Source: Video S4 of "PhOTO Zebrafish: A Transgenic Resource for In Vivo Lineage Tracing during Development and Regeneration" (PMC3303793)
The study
The authors make transgenic zebrafish that express two fluorescent proteins in all cells, one on membranes and one in nuclei. One of them, Dendra2, turns from green to red under 405 nm light, so chosen cells can be marked and followed.

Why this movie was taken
To test following membranes and nuclei together in a live heterozygous F1 PhOTO-M embryo, from late gastrulation (>80% epiboly) to early segmentation. Animal pole view; confocal maximum projection of the first 21 µm. Green: unconverted membrane Dendra2. Red: photoconverted membrane Dendra2, segmented by software. Blue/cyan: H2B-Cerulean in all nuclei. Multi-coloured solid shapes: computer-segmented nuclei inside the red cells, tracked backward from the last frame. A few photoconverted cells of the overlying enveloping layer were left out of the segmentation. A: segmented cells over bright field, where the paper says the developing head and optic primordia can be seen. B: the same over merged fluorescence. C: segmented cells alone, zoomed. The clock runs from 00h:00m to 05h:04m; about 15 distinct time points. Scale bars 50 µm.

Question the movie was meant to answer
What do the photoconverted cells, their membranes and their nuclei do over this period, in position, shape and number?

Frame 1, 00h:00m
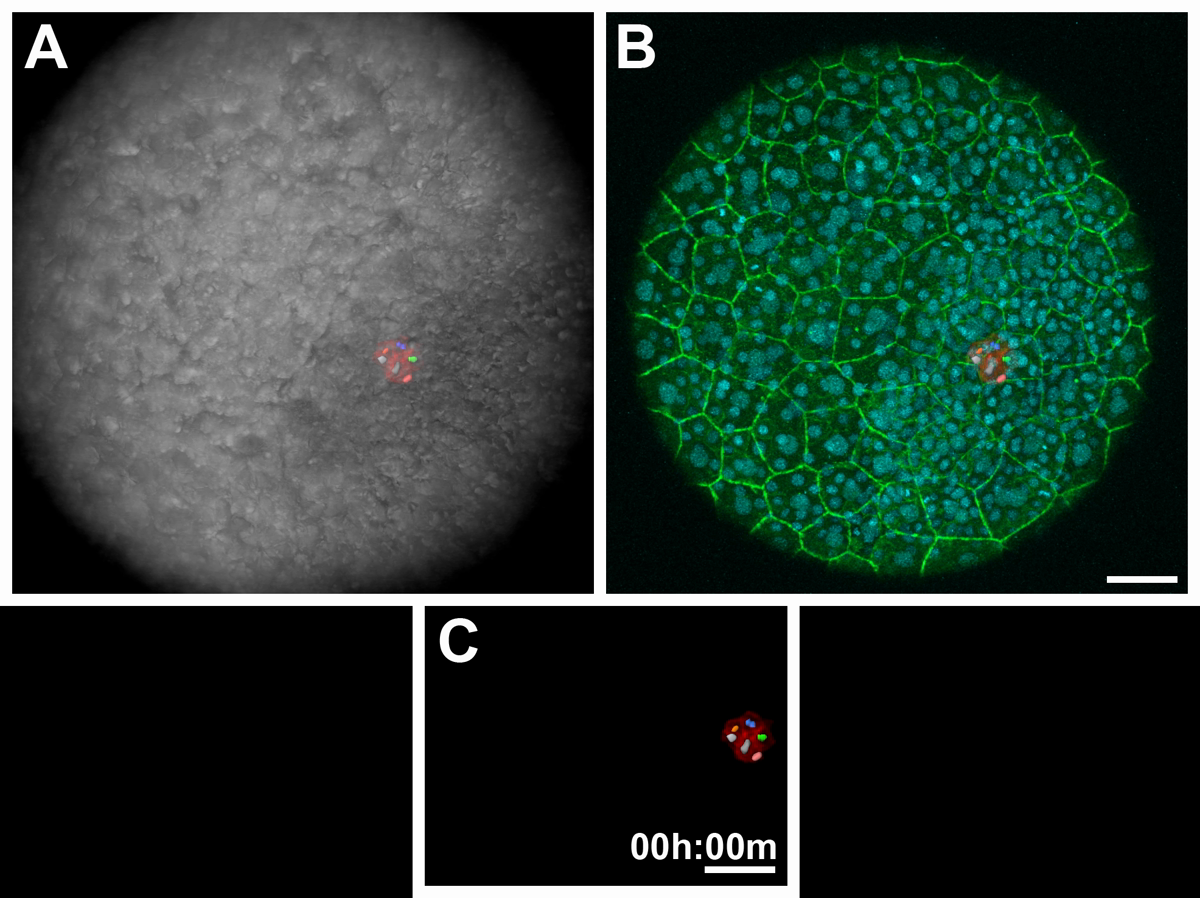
The embryo is completing gastrulation, with two cell populations stacked at its animal pole. On top lies the enveloping layer, a thin epithelial cover whose broad polygonal cells, many about 40–50 µm across, meet at continuous borders rich in membrane Dendra2. Beneath it, deep cells form the embryo proper, and their H2B-Cerulean nuclei show through the cover, many of them small. These nuclei are most crowded in a region around and beside the marked patch, probably the anterior neural plate and its border as deep cells converge there. In zebrafish generally, dorsal ectoderm near the animal pole gives rise to forebrain and eyes, and a narrow preplacodal band of ectoderm surrounds the anterior neural plate near the end of gastrulation (PMC2944784).

Photoconversion has given a compact group about 30 µm wide a heritable mark: converted Dendra2 persists and passes to daughters, though it dilutes as new unconverted protein is made. Six segmented nuclei sit close together inside it, so the group still appears to be one coherent neighbourhood. The solid shapes fill only part of the real H2B-Cerulean nuclei, so they report position better than nuclear form. Bright field shows no brain or eye outline yet, only uneven tissue. The experiment now asks whether these neighbours stay together, where they go, and how they reshape and multiply as the head forms.

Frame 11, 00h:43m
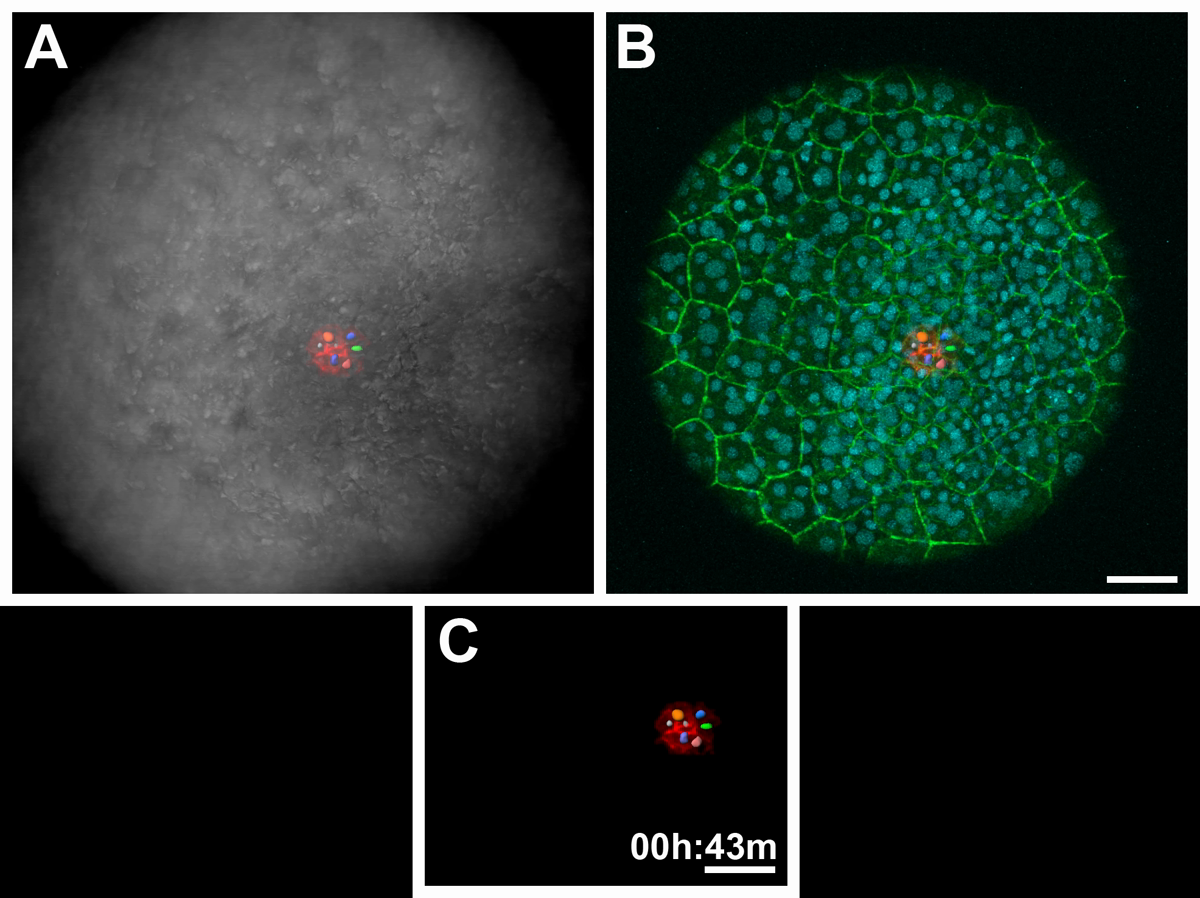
The deep layer is advancing across the animal pole and carrying the marked cells with it. The group has travelled about 40 µm in 43 minutes, roughly 1 µm/min, and the front of the crowded H2B-Cerulean nuclei has moved the same way, into territory where deep nuclei were sparser. Enveloping-layer junctions, including those above and around the group, shift only about 5 µm or less over the same interval. The deep cells are therefore sliding beneath a nearly stationary cover, and whole-embryo rotation cannot explain their movement. This fits the anterior ectoderm, neural plate and its border, moving forward as gastrulation ends.

Within the moving sheet, the neighbours stay together but loosen. The marked patch widens from about 30 to 40 µm, and two nuclei come to lie at its trailing edge, suggesting modest rearrangement. Segmented nuclei rise from six to seven; a division is plausible, but none is resolved here, and a nucleus entering the imaged depth would look the same. Compact, bright chromatin bars outside the patch earlier in the interval indicate mitosis in the surrounding tissue.

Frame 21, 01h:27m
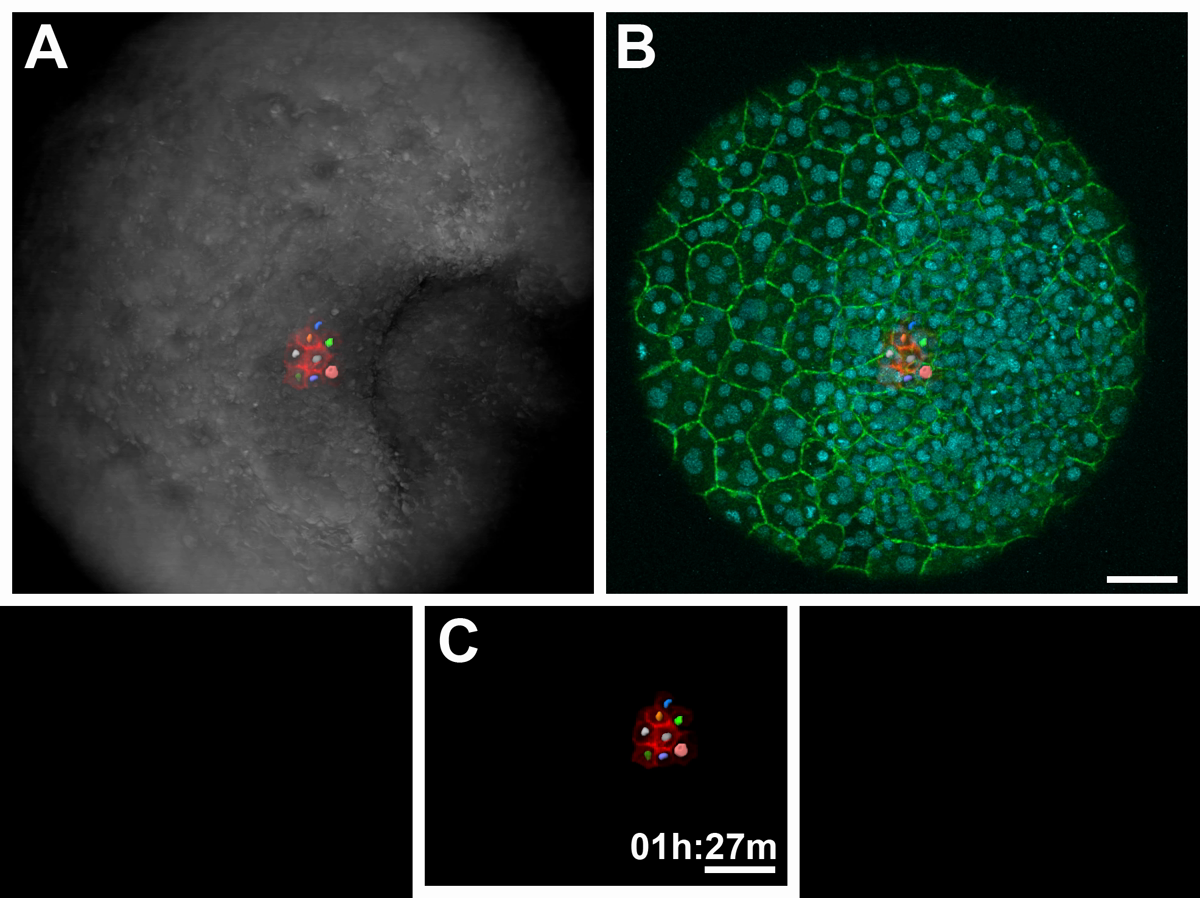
The anterior deep tissue is starting to take shape, while the marked cells move more slowly and spread across their line of travel. The group advances only about 15 µm in 44 minutes, roughly a third of its earlier speed, at a fairly even pace. The patch lengthens from about 40 to 50 µm sideways but stays about as wide, so its cells are rearranging locally as well as being carried along. Converted membrane Dendra2 now outlines polygonal cells around several nuclei, suggesting they are settling side by side.

An eighth segmented nucleus appears by 01h:05m in a membrane-bounded lobe at one lateral end. The cell could be a daughter or could have intercalated from below, but the imaged cap also widens slightly, so simple entry into view is possible.

Behind the group, bright field reveals a sharpening curved border around a darker region, coinciding with crowded H2B-Cerulean nuclei. This is probably early relief of the forming head, perhaps the anterior neural plate thickening or bending.

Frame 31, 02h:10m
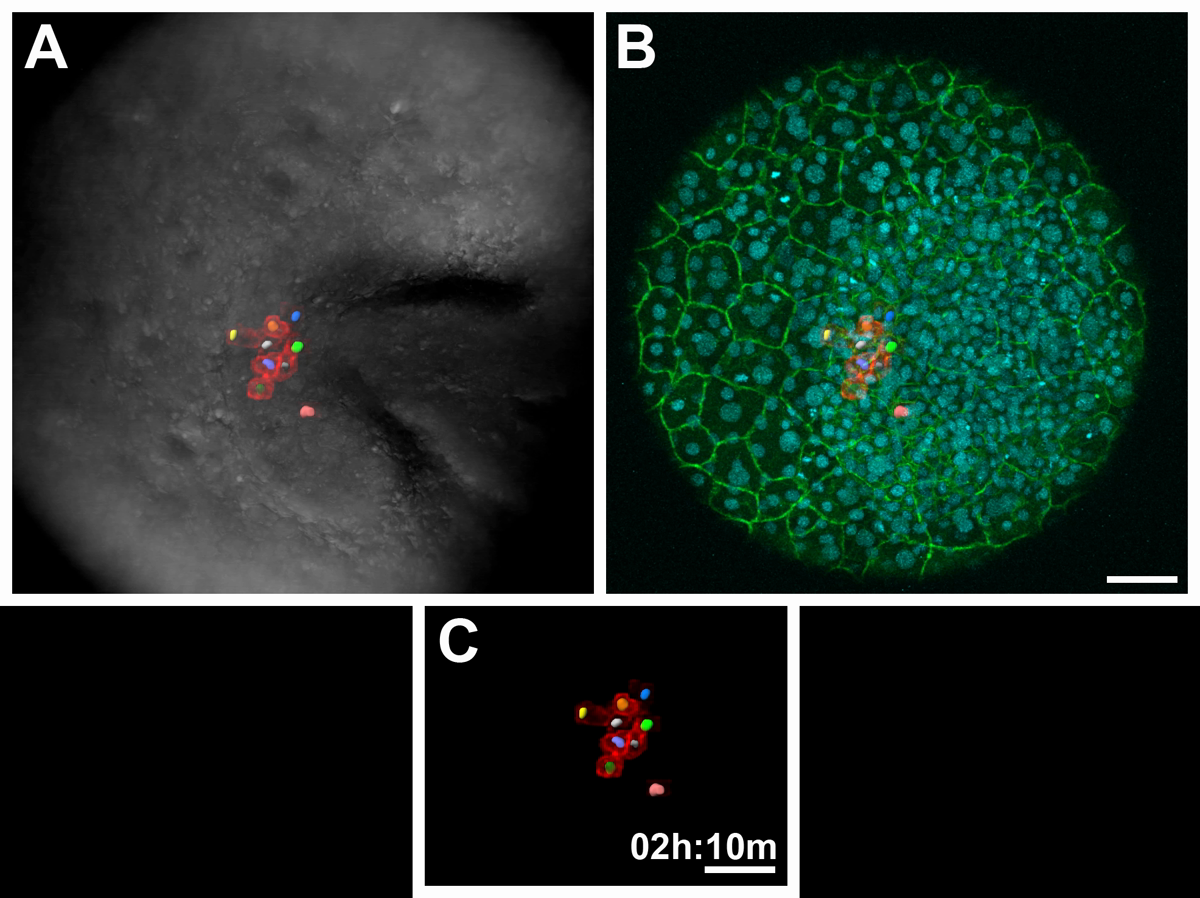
The head is folding into clearer relief, and the marked cells' neighbourhood is now breaking up. The curved border behind the group has resolved into two grooves that diverge backward from near the marked cells around a darker middle region. This is probably the rising anterior brain with optic primordia taking shape, though no eye boundary is certain yet.

The main group advances by about 25 µm in 43 minutes, so the earlier slowing was temporary. Its cells do not move as a block: one nucleus trails off sideways until about 35 µm separates it from its nearest marked neighbour, while another shifts from the edge to between its neighbours, consistent with intercalation. Converted membrane Dendra2 now outlines rounder cells with gaps, where unmarked cells may have inserted.

A ninth segmented nucleus appears by 02h:10m about 25 µm ahead of its nearest marked neighbour, inside a faint, elongated membrane outline. It may belong to a cell rising from below or to a daughter, but no division is resolved.

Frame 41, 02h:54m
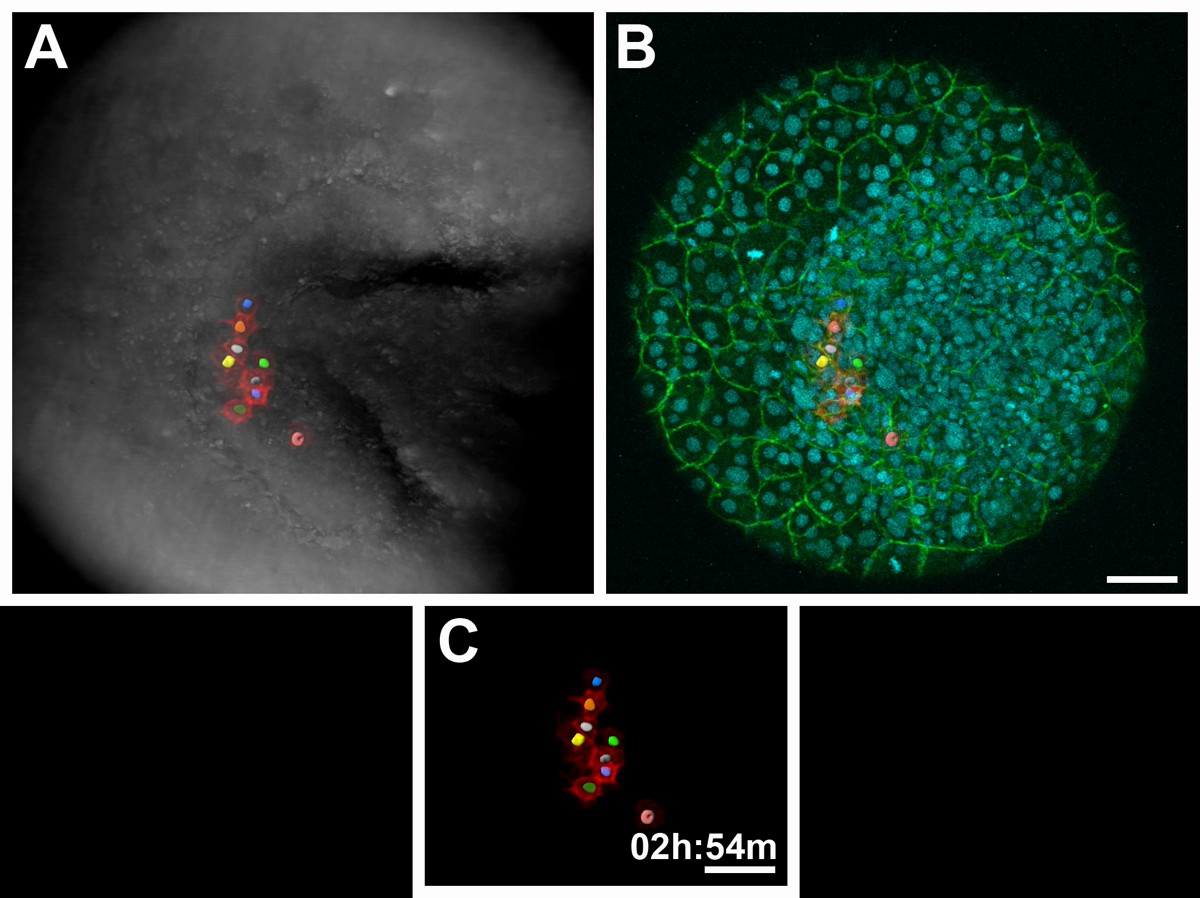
The marked cells intercalate into a narrow file along the front of the forming head. Across their direction of travel the main group lengthens from about 50 to 75 µm, while front to back it narrows from about 45 to 25 µm, a local convergence and extension. Rear nuclei advance up to about 35 µm, but the cell formerly in front barely advances and slips sideways into the file. Two side-by-side neighbours also end up one behind the other along the file. The file lies within a crescent of closely packed deep-cell membranes and crowded H2B-Cerulean nuclei that wraps the head's front. The crescent itself has moved forward by about 35–40 µm. Tissue advancing from behind faster than the leading cells may therefore compress them front to back, but no force is recorded here.

By 02h:54m, rounded membrane outlines have become angular and spiky, perhaps from protrusions or squeezing between unmarked neighbours. The straggler falls further behind, to about 45 µm.

The grooves' front ends move forward. Faint curved rims lie outside them, but nothing yet shows which relief belongs to the optic primordia. Nine segmented nuclei remain, so rearrangement, not division, explains this elongation; condensed chromatin bars show mitosis only outside the marked group.

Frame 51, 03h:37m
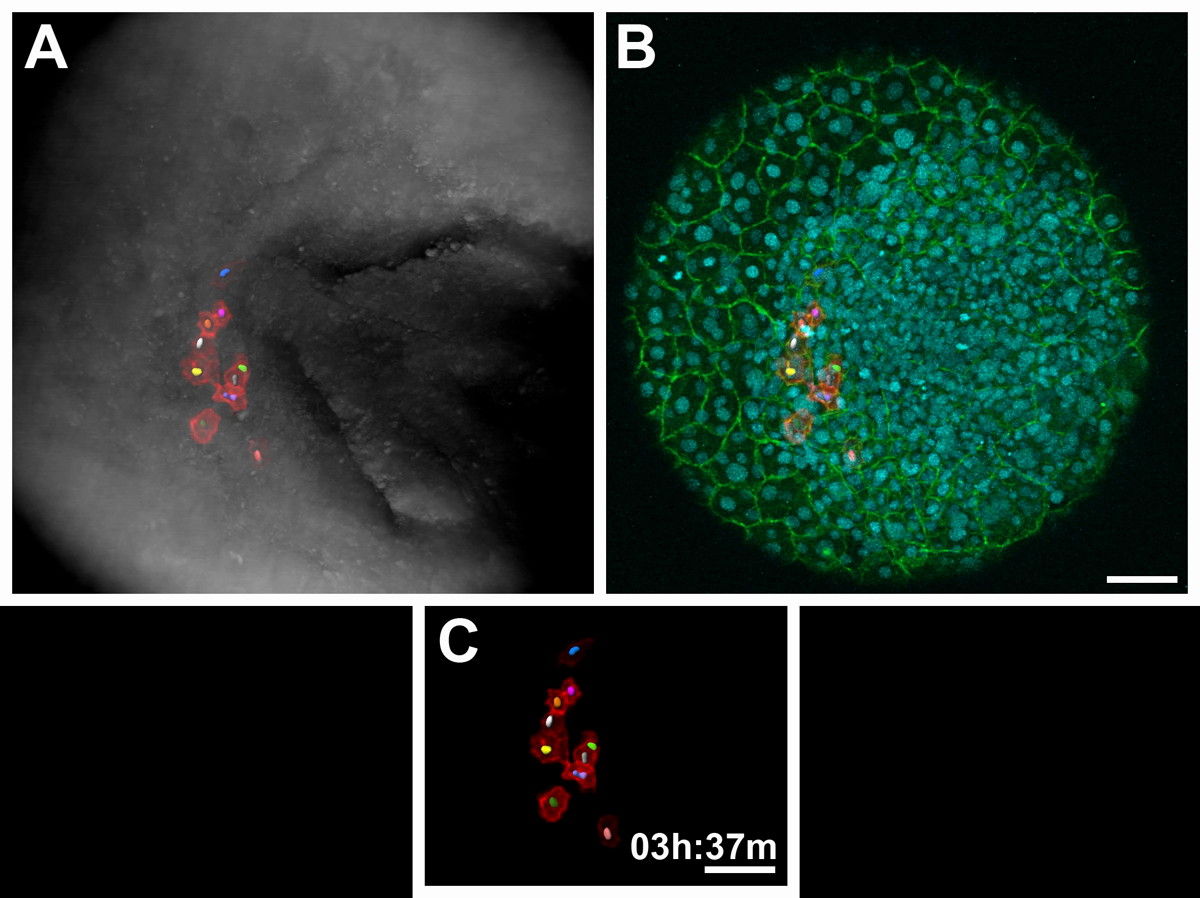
The marked cells now move apart along the front of the growing head. Most nuclei advance another 15–30 µm, but the ends of the main group also spread sideways, stretching it from about 75 to 110 µm. One end cell and the cell at the opposite end each come to lie nearly 30 µm from their nearest marked neighbour, and unmarked cells probably fill the gaps. The straggler keeps pace, still about 45 µm away. The spreading could come from the head widening behind them, from unmarked cells inserting between them, or from their own crawling; the frames do not separate these.

A tenth nucleus appears beside an existing one by 03h:16m; by 03h:37m the two are about 13 µm apart, each in its own lobe of converted membrane Dendra2. This is the best candidate yet for a division, though no mitosis is resolved. At 03h:37m a bright, condensed H2B-Cerulean figure overlaps the edge of one of these two cells, but in projection it may belong to an unmarked cell above or below. Some marked cells now have broad, smoother outlines, suggesting flattening.

The grooves deepen and splay apart, while a rounded lobe emerges inside one. The optic primordia therefore probably lie inside the grooves.

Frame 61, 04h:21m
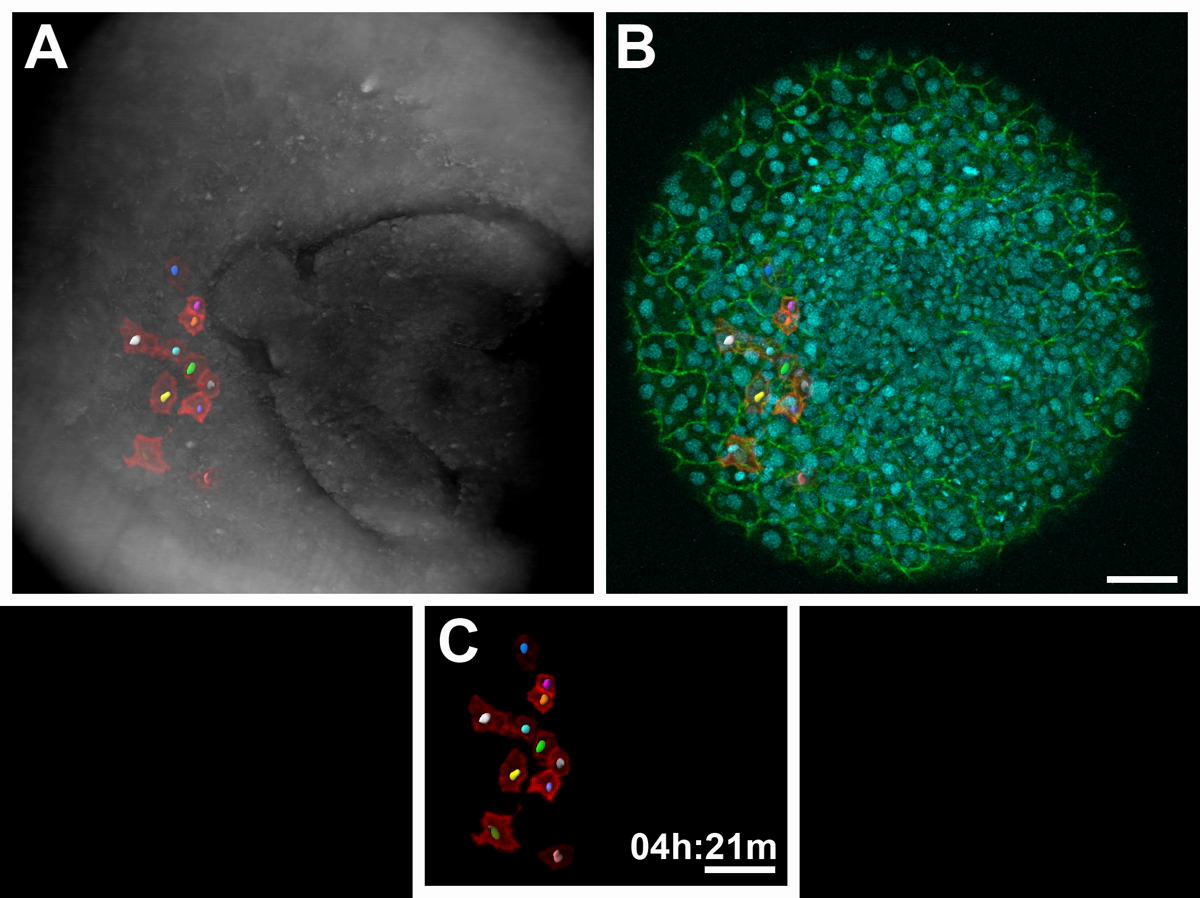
The head bulges forward and its optic primordia become distinct, while the marked cells spread in two dimensions just ahead of it. Smooth oval lobes, probably the optic primordia, now flank a blunt front, set off by notches. The leading border gains about 20–25 µm. Marked nuclei advance unequally, by roughly 10–45 µm, so the main group widens from about 110 to 130 µm and deepens from about 30 to 55 µm. One end cell becomes more isolated. Broad, angular Dendra2 outlines ahead of the brain border suggest flattening, perhaps as non-neural ectoderm.

A single nucleus is replaced by two about 16 µm apart by 03h:59m. They reach about 30 µm apart by 04h:21m, with marked membrane still spanning between them. This makes eleven and is probably a division, although the mitosis falls between time points. The earlier candidate pair stays together, about 10 µm apart. The isolated end cell shows two nuclear shapes at 03h:59m but only one at 04h:21m, so this gives no evidence of a lasting division; an overlying nucleus or the segmentation could explain it.

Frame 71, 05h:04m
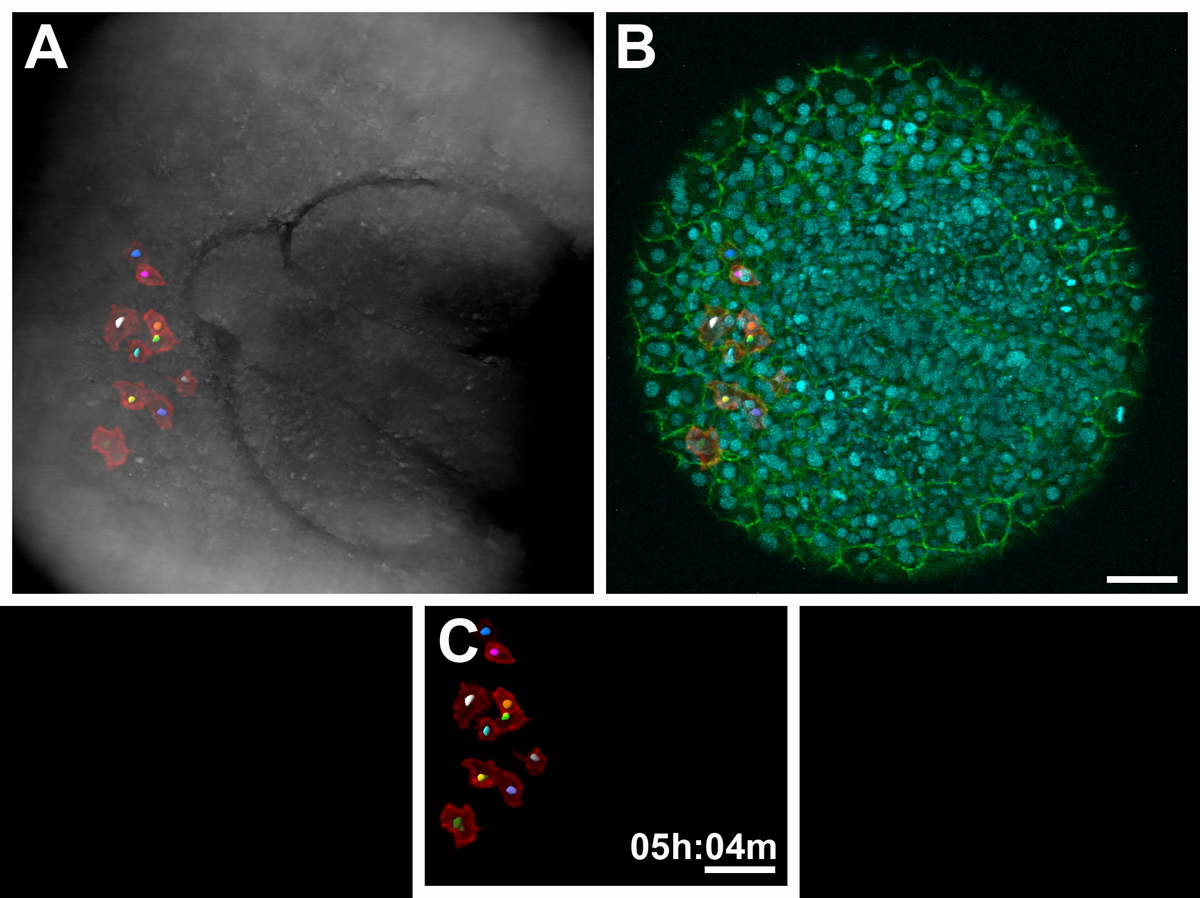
The marked cells now regroup more than they spread, still travelling ahead of the growing head. Most advance about 25 µm in 43 minutes, the brain border about 20 µm. The main group stays about 135 µm wide but breaks into smaller clusters, with gaps of 30–40 µm that unmarked cells probably fill.

Neighbour exchange explains much of this. The first candidate sister pair separates steadily from about 10 to 38 µm; one joins the isolated cell at its end of the group, the other settles about 9 µm from a different marked nucleus. The later pair remains about 25 µm apart, now in separate membrane outlines, so these daughters are probably independent cells.

The straggler is present at 04h:43m but has disappeared in both membrane and nucleus by 05h:04m, leaving ten nuclei. It probably left the imaged depth, though loss is possible. A different cell loses its segmented nucleus at 04h:43m while keeping its membrane, then has it back at 05h:04m, so the count at any one time can miss a cell. At 04h:43m a condensed H2B-Cerulean plate and a separating pair of bars lie against marked outlines, but no new marked nucleus follows, so these mitoses probably belong to unmarked neighbours. Narrow clefts now set off the optic primordia, and the original 30 µm neighbourhood has become a dispersed band in front of them.

